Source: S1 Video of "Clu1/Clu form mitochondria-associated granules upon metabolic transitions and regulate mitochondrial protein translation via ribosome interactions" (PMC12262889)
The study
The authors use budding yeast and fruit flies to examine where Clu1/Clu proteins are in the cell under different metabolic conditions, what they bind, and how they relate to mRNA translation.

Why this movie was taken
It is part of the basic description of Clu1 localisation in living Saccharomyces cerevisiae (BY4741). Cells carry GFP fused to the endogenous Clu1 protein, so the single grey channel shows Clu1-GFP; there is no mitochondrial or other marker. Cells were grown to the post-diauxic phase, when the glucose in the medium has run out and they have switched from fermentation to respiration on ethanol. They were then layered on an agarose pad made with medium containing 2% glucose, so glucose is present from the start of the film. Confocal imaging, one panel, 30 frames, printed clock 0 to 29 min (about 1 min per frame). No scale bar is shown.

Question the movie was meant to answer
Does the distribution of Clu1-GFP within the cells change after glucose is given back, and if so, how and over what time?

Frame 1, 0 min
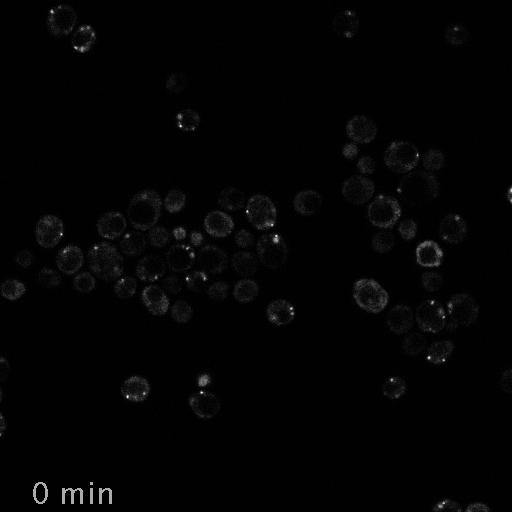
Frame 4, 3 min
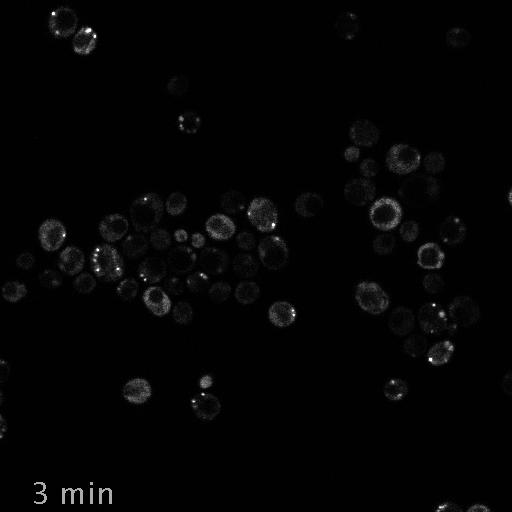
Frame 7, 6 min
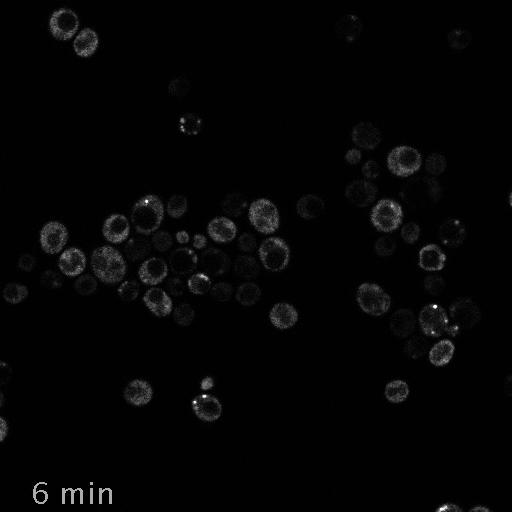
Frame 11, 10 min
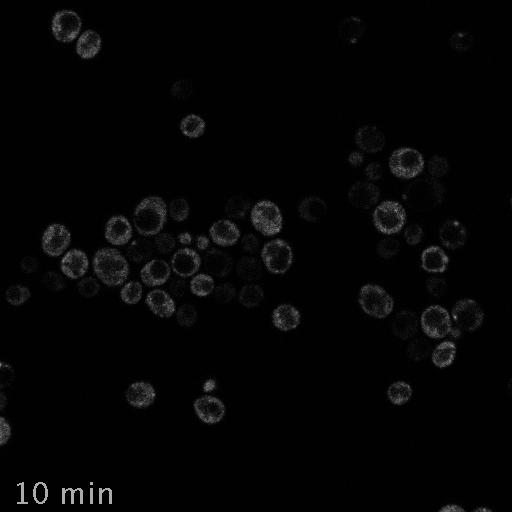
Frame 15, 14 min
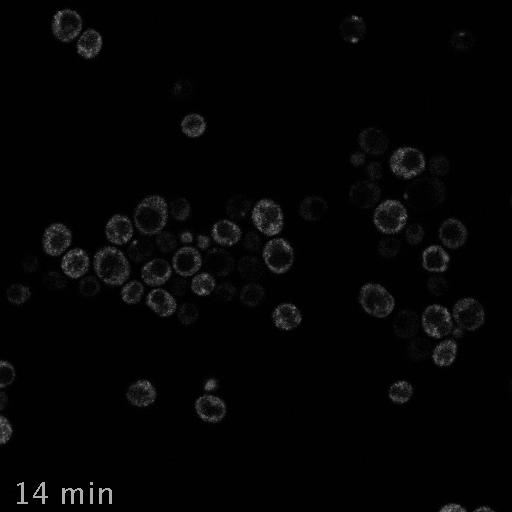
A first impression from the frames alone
Long, variable waiting time but a fast final step: a switch-like trigger in each cell. Seen: cells in the same field lose their foci at times spread over more than ten minutes, yet most complete the loss in one or two frames, and several foci in one cell usually vanish nearly together, whatever their size. Inference: the assembly probably responds to a shared cytoplasmic variable crossing a threshold, and cells differ mainly in how long they take to reach it. Passive dissolution at a fixed rate would make large foci outlast small ones.

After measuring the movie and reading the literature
Each yeast cell brightens, then abruptly loses clumps
After sugar is returned, each responding starved yeast cell waits a different time (about 1 to 14 minutes) before its glowing protein becomes diffuse within about three minutes, and in most cells that could be measured the protein clumps first brighten along with the rest of the cell.

Yeast living on ethanol gather Clu1 into bright foci. When glucose returns the foci go. The first reader saw cells do this at different times but quickly once begun, with foci of one cell going nearly together, and inferred a trigger in each cell.

Two of the three claims hold. In 25 of 59 regions the cytosolic signal reached half-rise at 1.3 to 14.3 min (median 4.0), while the rise took about 3 min whatever the wait. Foci that could be timed fell in about 1.2 min, near the frame limit.

The third, within-cell synchrony, is not secure. A first test supported it strongly (1.0 min within cells, 3.8 between), but its tracking window came from each cell's own timing. Without that window the test failed (p 0.24), with loss times within 1 min in only 5 of 21 cells. Some late times are tracks that jumped to cytosolic grain after the foci had gone, so the failure is not clean either. By eye most cells clear together, and one clearly does not.

The reader missed that foci brighten before they vanish. Of 37 foci, 26 rose more than 1.3-fold, against 12 of 63 control measurements in non-responding regions; 13 of 16 cells show it. By cell trace, 11 of 15 rise jointly with the cytosol and four do not. Focus width did not change, which does not favour refocusing. Whole-cell signal rose 2.4-fold in 16 late cells while non-responders stayed flat.

This is what is seen. The cause is untested. I infer that GFP is quenched in an acid cytosol and recovers as the cell restarts metabolism; pH in such preparations is known to change cell by cell with varied onset. Out-of-plane foci remain a rival that only z-stacks could remove. pH as the cause of dissolution is doubtful, since the paper reports loss of foci on carbon removal and after glucose in CCCP-treated cells. A threshold is not shown.

The paper says only that foci dissipate within minutes. Its Fig 1D, enlarged, shows staggered loss and early brightening that the passages found do not mention. Rapid refeeding dissolution, sometimes delayed, is known for actin bodies, proteasome and Sam1 assemblies. What is left as new is the pre-loss brightening and the single-cell waiting times for Clu1, in one movie.

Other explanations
(1) Each focus dissolves independently. For: window-free synchrony test not significant, only 5 of 21 cells within 1 min; c20 sequential. Against: cells differ by over 10 min while most look cleared within 1-2 frames by eye; no size effect; brightening first. About 15%.

(2) Out-of-plane foci dissolve into the imaged plane, with no change in GFP brightness. For: single plane. Against: in-plane foci themselves brighten in 26 of 37 cases. This needs a z-stack, which does not exist. About 25% as the main cause of the cytosolic rise.

(3) Foci move into focus or fuse. Against: width unchanged (26 foci, 10 narrower), each cell at its own time. Growth by recruitment is not excluded by width at this resolution. About 10%.

(4) Staggered glucose arrival. Against: no spatial clustering (Mantel rho 0.06, p 0.26, 25 cells, weak). About 15%.

(5) Display scaling, bleaching, saturation. Against: one scale, flat controls. Under 3%.

(6) Starvation depth sets the lag. Baseline brightness predicts T (rho -0.65, T above 3.5 min, n 16), but so does plateau brightness (-0.64) and baseline/plateau does not (-0.20): confounded, not evidence.

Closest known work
Nearest: PMC5654966 (opened, passages): glucose to diauxic-shift yeast under agarose; pH-sensitive GFP shows cell-by-cell pH oscillations with heterogeneous starts and no neighbour synchrony. Same preparation and cell-autonomous timing; no condensates. LEFT AS NEW: brightening of Clu1 foci before their dissolution, and single-cell waiting times for Clu1.

PMC12262889 (source, opened): same dissolution, no single-cell kinetics found.

PMC5798409 (opened, passages): actin bodies mobilised on refeeding, glycolysis-dependent, 25-45% of old cells delayed past 15 min.

PMC11920827 (opened, passages): proteasome condensates fall over 10-11 min after glucose; mainly population counts.

PMC13406880 (opened, passages): Sam1 foci dissolve within minutes and need metabolisable glucose.

PMC4850707 (opened, passages): acidification-driven assembly, reversed at neutral pH.

PMC7449696 (opened, passages): single-cell pH recovery after heat shock.

PMC8594939 (opened, passages): pH and foci at entry into quiescence.

PMC2440520 (opened, passages): actin bodies vanish within minutes of refeeding.

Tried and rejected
Window-free synchrony test: came out against the claim (p 0.24), partly from tracks jumping to cytosolic grain; kept as negative evidence. Watershed segmentation merged cells. Unconstrained peak linking was noisy. Refocusing as the source of brightening: focus width unchanged. Starvation depth as cause of lag: confounded. Cell size: no effect (rho -0.25, p 0.23). Spatial glucose front: not supported, weak test. Fly movie cannot test this.

